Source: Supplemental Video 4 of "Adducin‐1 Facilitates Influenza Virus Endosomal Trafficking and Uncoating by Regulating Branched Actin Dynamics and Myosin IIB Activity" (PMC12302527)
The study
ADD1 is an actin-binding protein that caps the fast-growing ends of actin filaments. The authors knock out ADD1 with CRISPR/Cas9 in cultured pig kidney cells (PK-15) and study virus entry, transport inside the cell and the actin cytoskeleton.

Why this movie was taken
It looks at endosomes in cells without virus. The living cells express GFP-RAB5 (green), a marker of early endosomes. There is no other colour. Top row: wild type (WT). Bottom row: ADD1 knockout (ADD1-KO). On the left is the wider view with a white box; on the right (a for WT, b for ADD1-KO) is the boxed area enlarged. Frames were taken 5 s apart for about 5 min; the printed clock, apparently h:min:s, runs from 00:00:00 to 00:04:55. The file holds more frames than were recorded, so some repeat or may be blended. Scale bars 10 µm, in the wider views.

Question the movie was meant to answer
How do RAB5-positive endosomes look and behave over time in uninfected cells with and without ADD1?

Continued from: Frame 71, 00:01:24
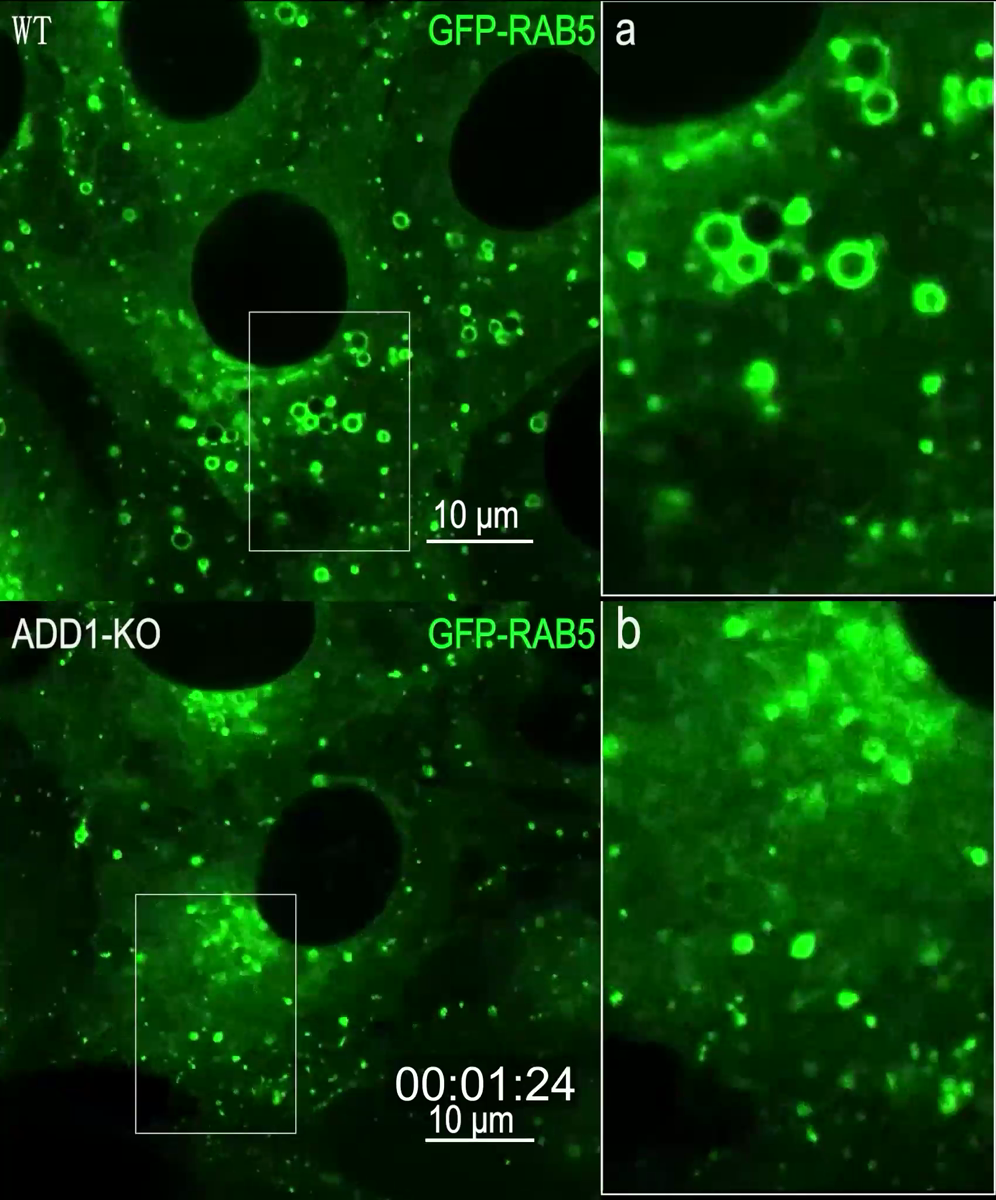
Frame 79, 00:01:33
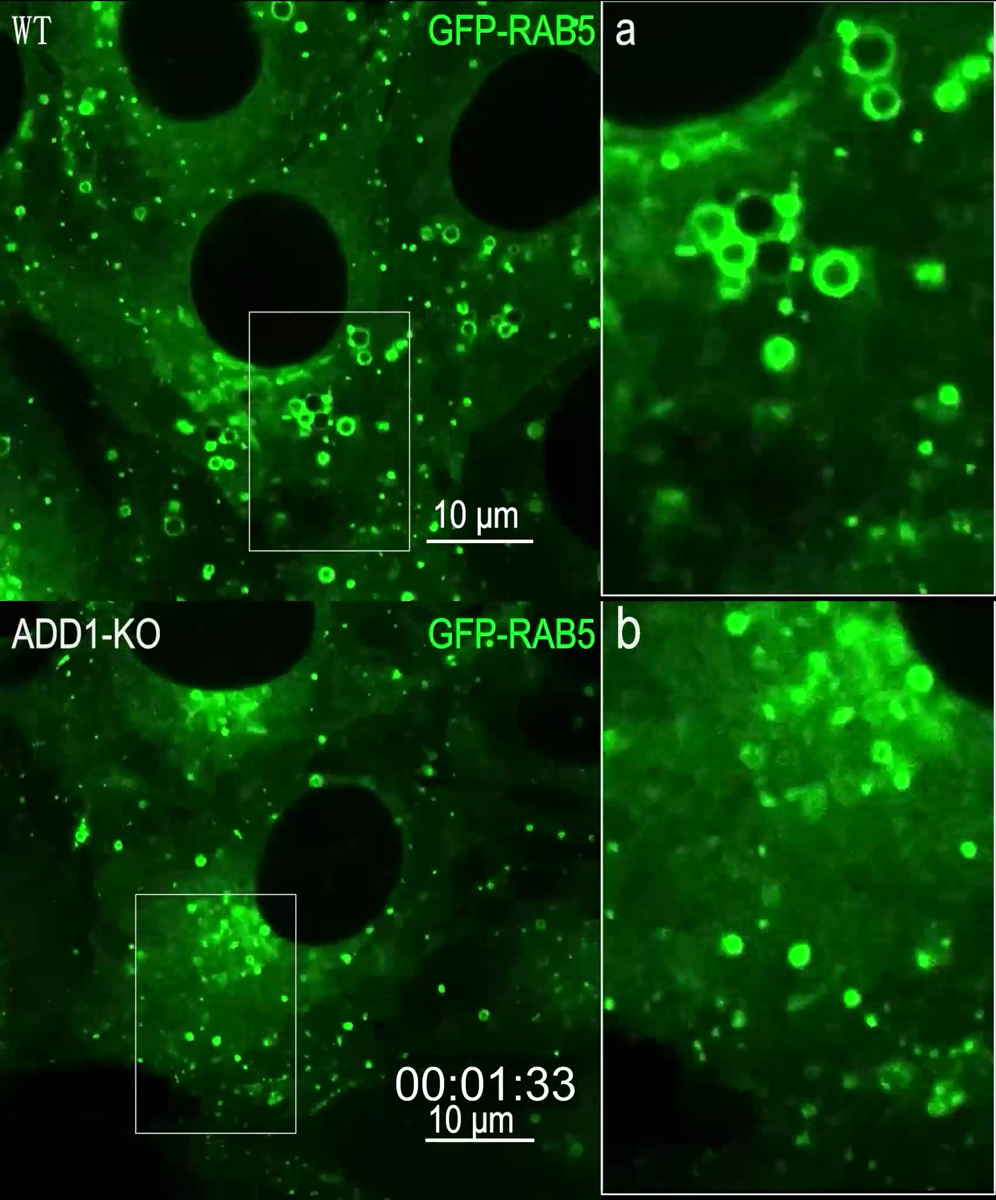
The wild-type endosomes keep exchanging neighbours without fusing: the four clustered ones retain separate lumens, and the lone large one shifts with the cluster but stays just apart. The compact body that I called a fusion candidate holds its round shape until clock 88-92, but by clock 93 it is irregular, with RAB5 spots strung beneath it along the thin-coated rim. These could be newly arrived vesicles, or the body dividing or being drawn out, so fusion is now less secure. A second compact body loses its small trailing spot and moves about 1 µm toward the cluster, mostly in the last 5 s. This again fits pause-and-run transport, with the spot detached, absorbed or out of focus.

In the knockout, the compact pair separates only slightly further and stays round. Several compact bodies stand out more clearly within the RAB5-rich cloud, including one beside the nucleus. Clustering or a focus shift could explain this, and no large lumen forms.

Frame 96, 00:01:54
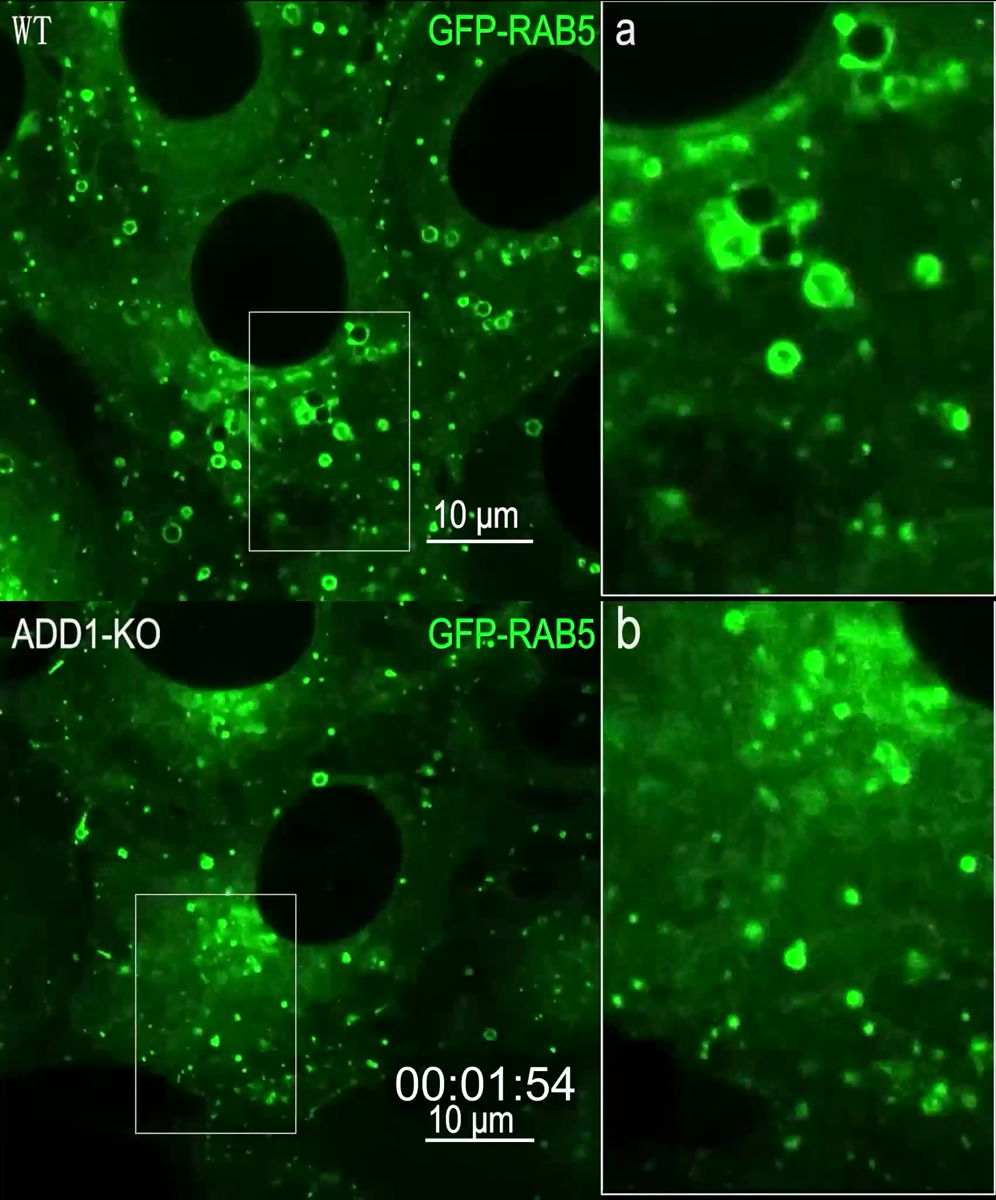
The wild-type cell now gives the strongest evidence so far for early endosome fusion. Until clock 103, a small RAB5-rich body sits beneath a thick-coated endosome. At clock 106 that body is gone, and the endosome is visibly wider with a larger lumen, which persists at clock 110. RAB5-driven fusion would add membrane and volume in this way. A focus shift is less likely because the nearby lone endosome keeps its size, but no opening between the two is resolved. By clock 114 the enlarged endosome and its thick-coated neighbour form one angular mass, either beginning to merge or overlapping. A spot also reaches the compact body below by clock 106 and then disappears, and this body shows a small lumen at 114. The lone endosome's lumen becomes partly obscured.

In the knockout, one of the compact pair disappears or dims by clock 110. The other stays similar in size, so fusion is not supported. Beside a nucleus outside the enlarged area, another knockout endosome resolves into a ring, so lumen-bearing endosomes do not require ADD1.

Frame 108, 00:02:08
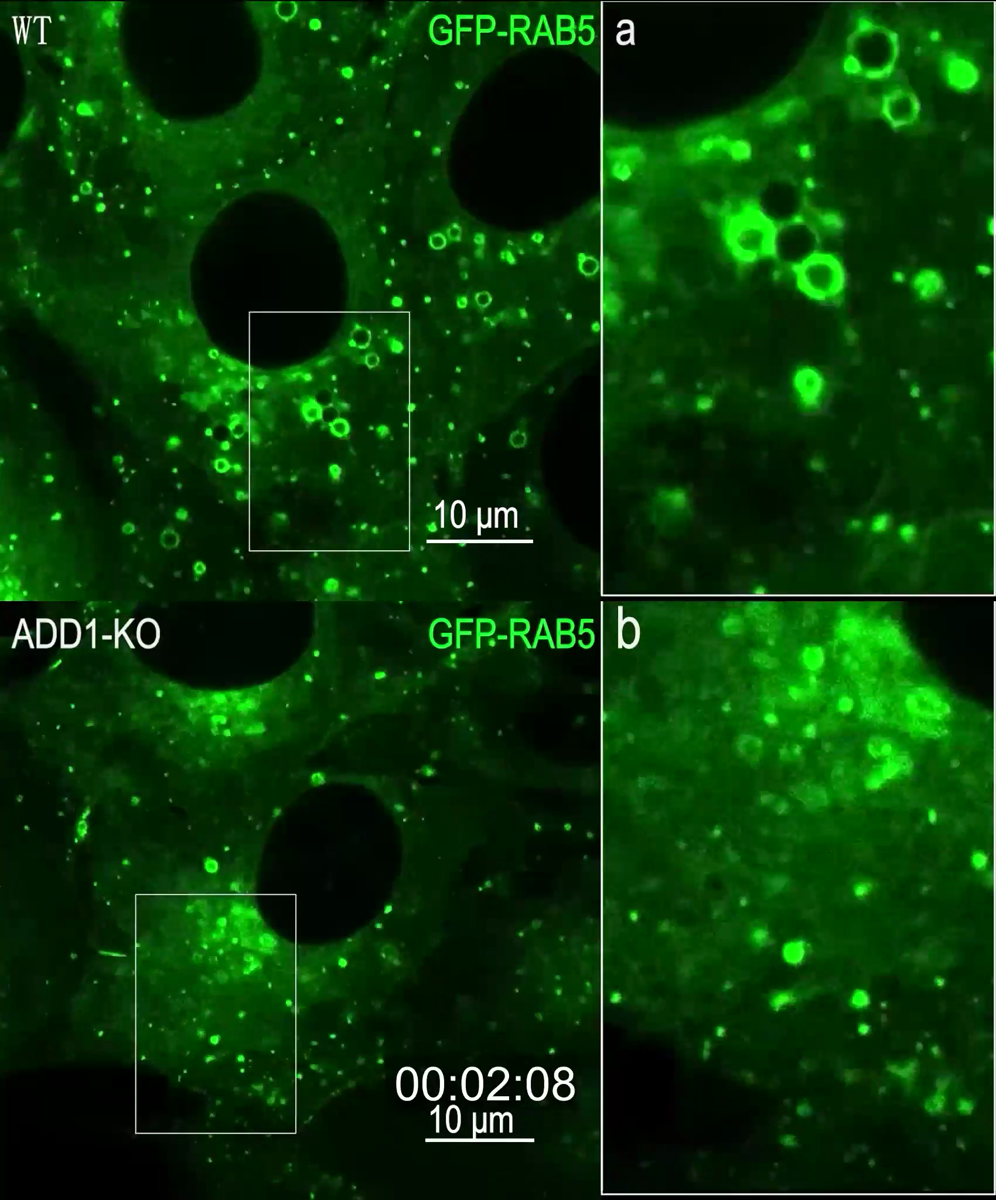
The wild-type pair that formed one angular mass now looks like a single endosome, with one thick RAB5 coat, one lumen and a nearly round outline by clock 128. The outline stays angular until about clock 126 and then relaxes, as newly joined membranes would. This strengthens fusion as the reading, but one partner could lie behind the other or out of focus. The lone endosome regains its lumen by clock 123, so its obscuring was probably overlap or tilt. It then meets a thin-coated endosome within the last 5 s, yet their lumens stay separate. The compact body below moves about 1.4 µm away from the cluster and ends teardrop-shaped, perhaps under a motor's pull or with a vesicle attached.

In the knockout, the remaining compact endosome hardly moves. Beside it, an elongated RAB5 structure brightens from about clock 119 and by 124-128 has a bright end and a faint extension toward a second compact endosome. A straight one about 2 µm long lies outside the enlarged area. If these are tubules, delayed cutting remains possible. Both keep their place through successive images, which vesicles merely passing during exposure would not do.

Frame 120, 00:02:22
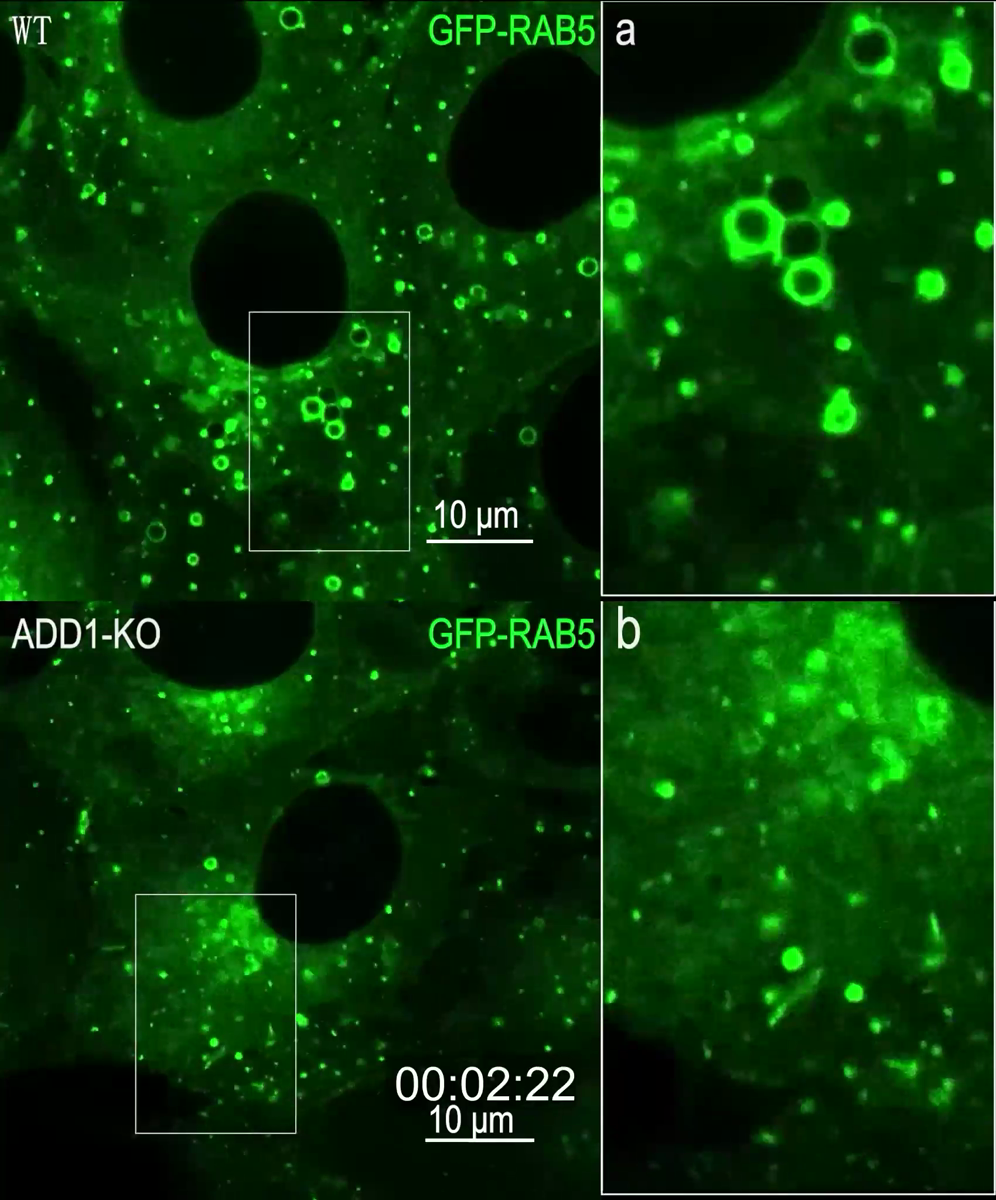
The wild-type thick-coated mass resolves into one large ring only by clock 142, so my earlier single-endosome reading was premature. RAB5 signal fills its lumen at clock 138-140, suggesting a second body was still over or against it. Its final wide lumen and even coat fit completed fusion, but that body could also have moved out of focus. The former lone endosome is drawn into a point at clock 133-135, with a RAB5 spot beyond the tip, then is round by 138 with the spot further off. It may have shed a vesicle or released a brief tether. The compact body moves another 1.5 µm, mostly in the first 5 s, and shows a lumen from 138.

In the knockout, the straight structure outside the enlarged area keeps its place throughout and is only dimmer at 142, favouring a tubule over a moving vesicle. The elongated RAB5 structure near the compact endosomes is forked at 133-138 and then lies diagonally, about 2.5 µm long. Because it never disappears between images, this is probably one structure reshaping rather than one thread replacing another. Another elongated structure lies nearby at 142. Delayed cutting is therefore more plausible, though unproven.

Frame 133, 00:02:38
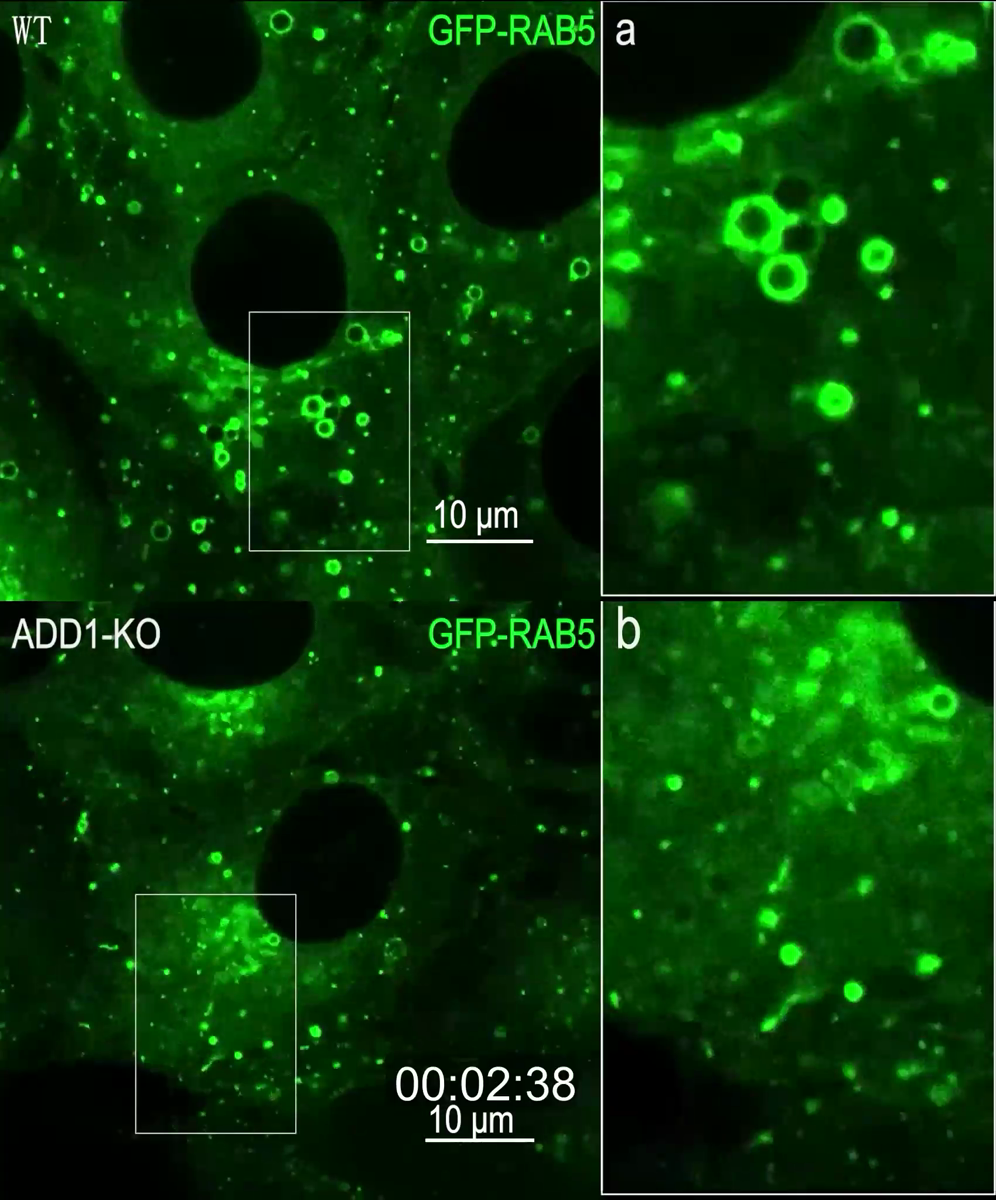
The wild-type large endosome keeps one wide, clear lumen throughout these 16 s. That strengthens the case that fusion is complete, although a partner that left focus is not excluded. Its angular outline probably reflects its contacts with neighbours. The former lone endosome moves nearly 1 µm against it, mostly at the end, without merging. A smaller lumen-bearing endosome drifts briefly outward, then runs nearly 3 µm toward the cluster in two lengthening steps, reaching roughly 0.3 µm/s. This fits microtubule-motor transport better than drift, since the other endosomes do not share the movement. The teardrop-shaped body becomes round by clock 147, perhaps by absorbing an attached vesicle, but no merger is resolved.

In the knockout, the diagonal RAB5 thread persists from clock 142 to 158 while bending, with a swollen end. A vesicle blurred by motion would not do this, so a tubule is likelier, and slow cutting remains possible. The nearby compact endosomes barely move. A ring about 1 µm wide sharpens beside the nucleus from 147, probably by refocusing or reshaping, again showing that lumens form without ADD1.

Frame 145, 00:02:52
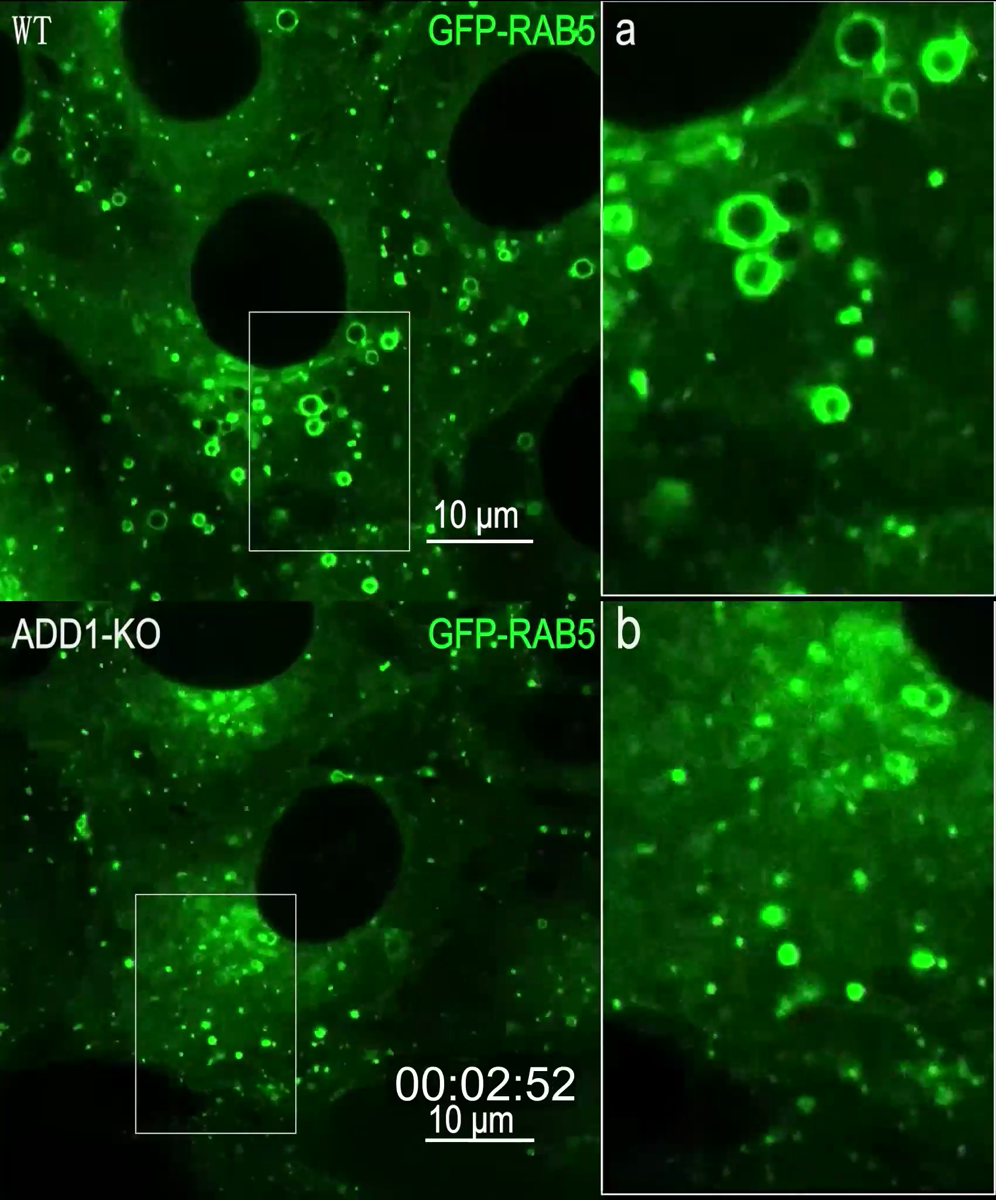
A wild-type endosome beside the nucleus gives the clearest fusion-like sequence so far. At clock 158 it is two joined RAB5-rich lobes, about 2.2 µm long. The waist is lost by 168 while a lumen opens, and by 172 there is one thick-coated ring with a short protrusion. Its projected area stays near 2.4-2.7 µm², as expected if both lobes joined into one body, although rotation of an overlapping pair is not excluded. In the cluster, the large endosome keeps its wide lumen, and its thick-coated neighbour stays separate in contact with it; the neighbour's lumen becomes partly obscured at the end, probably by tilt or a body over it. The smaller lumen-bearing endosome fades abruptly by clock 163 and leaves a faint body almost in place, so it most likely left focus rather than fused. RAB5 spots gather beside that body by clock 172, and the compact body on the thin-coated pair dims too.

In the knockout, the diagonal thread persists until about clock 165, then shortens and blurs, but a diffuse bar about 2 µm long stays in the same place and at the same slant at 172. A tilt out of focus or partial retraction would do this; no departing fragment is seen, so cutting is not supported. A compact endosome now touches the knockout ring with its lumen still separate, so such contacts also form without ADD1.

